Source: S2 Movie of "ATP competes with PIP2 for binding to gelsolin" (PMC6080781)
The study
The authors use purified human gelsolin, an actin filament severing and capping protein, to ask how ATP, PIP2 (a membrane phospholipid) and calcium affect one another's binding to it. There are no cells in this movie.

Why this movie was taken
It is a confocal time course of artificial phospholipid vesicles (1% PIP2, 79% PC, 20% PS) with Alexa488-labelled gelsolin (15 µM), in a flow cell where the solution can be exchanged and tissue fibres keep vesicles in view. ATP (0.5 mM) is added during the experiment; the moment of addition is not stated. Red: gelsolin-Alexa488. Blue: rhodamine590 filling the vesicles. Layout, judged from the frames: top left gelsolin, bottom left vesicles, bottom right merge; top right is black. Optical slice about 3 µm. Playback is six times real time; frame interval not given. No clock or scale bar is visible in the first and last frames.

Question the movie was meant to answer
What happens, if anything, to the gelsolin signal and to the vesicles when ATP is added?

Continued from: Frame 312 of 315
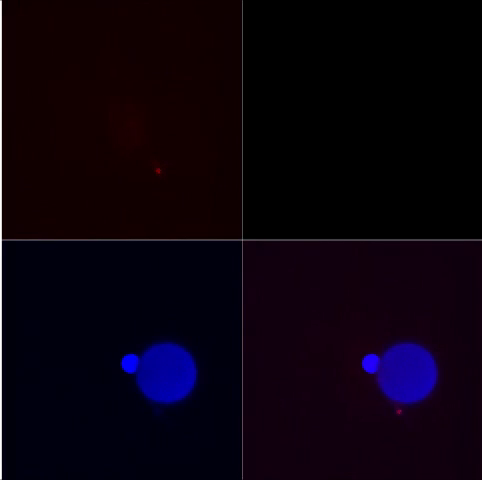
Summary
Purified gelsolin begins as a bright, grainy coat on a sealed vesicle whose PIP2 and PS mimic the inner plasma membrane. From other work, its basic stretches bind PIP2, and ATP is thought to compete for overlapping sites. No clock is visible, so I give times as frames; each scan is held for about four of them.

The coat is stable to about frame 57, and its face clusters keep their places. A gelsolin-poor lobe is then lost by frame 70, probably tugged by flow or moved out of the slice. The rim falls to less than half of its starting signal near frame 110, recovers to about three quarters by frame 123, probably after a slice or tilt change, and is just over half by frame 138. It thins slowly to about frame 189, then falls faster, from about 40% at frame 204 to about 15% at frame 237. A faint ring stays nearly level until frame 300 and drops into background in one scan at frame 301, when the vesicle also shifts and its profile narrows. The frames after that add little or no new time.

The main lumen stays filled with rhodamine throughout, so the membrane remains sealed. Its profile becomes smaller and rounder, and later brighter. A gelsolin punctum remains below it.

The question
Gelsolin largely leaves the visible membrane while the main vesicle stays intact and filled, as expected if ATP displaces gelsolin from PIP2 without rupturing the bilayer. Frames 1, 144, 210, 237 and 298 show the loss; roughly half of it precedes frame 138, and the clearest sustained fall is from about 204 to 237. During that fall the lumen's edge sharpens, so simple defocus does not explain it.

The movie answers the question only partly. It shows loss of membrane gelsolin signal well, but not its cause. The moment of ATP addition is unmarked, and no buffer-only exchange is shown. Bleaching, washout of free gelsolin and changes in slice level or tilt could all contribute; the earlier losses and the last step at frame 301 coincide with changes in vesicle profile. Only one coated vesicle is followed. In the study's companion movie, where additions are marked, two of the largest vesicles lose about half or more of their gelsolin relative to rhodamine soon after the ATP label, and vesicles take up label again after fresh gelsolin. That supports reversible release there, though some smaller vesicles do not follow it and that movie also lacks a buffer control.

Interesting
1. The main vesicle's profile narrows to about 70% of its starting diameter and its lumen ends about 1.6 times brighter, but not together (frames 57, 144, 206, 262). Most of the narrowing comes between about frames 58 and 150, while the lumen is no brighter; most of the brightening comes between about 204 and 256, at nearly constant diameter. Osmotic concentration of the dye therefore fits poorly. A flattened or tilted vesicle rounding up and filling more of the slice fits better, and would also explain the loss of face puncta. The timing mismatch is clear; the cause is a guess. Z-stacks during exchange with osmotically matched ATP and buffer would test it.

2. Gelsolin never clearly rims the lobe or the small attached vesicle, although the neighbouring membrane is coated (frames 1, 144). PIP2 content may differ between vesicles, or contact may block access. The difference is clear, but its cause is a guess. A fluorescent PIP2 sensor, such as a labelled PLCδ PH domain, imaged with gelsolin would help.

3. A gelsolin punctum remains below the vesicle after the ring disappears (frames 301, 312), at the base of a strand first seen near frame 154. It may be aggregated protein or a tether that holds gelsolin more tightly, but its sudden brightness at frame 301 probably reflects a better position in the slice. Confidence is low. A membrane dye, photobleaching recovery and a higher ATP dose could separate these.

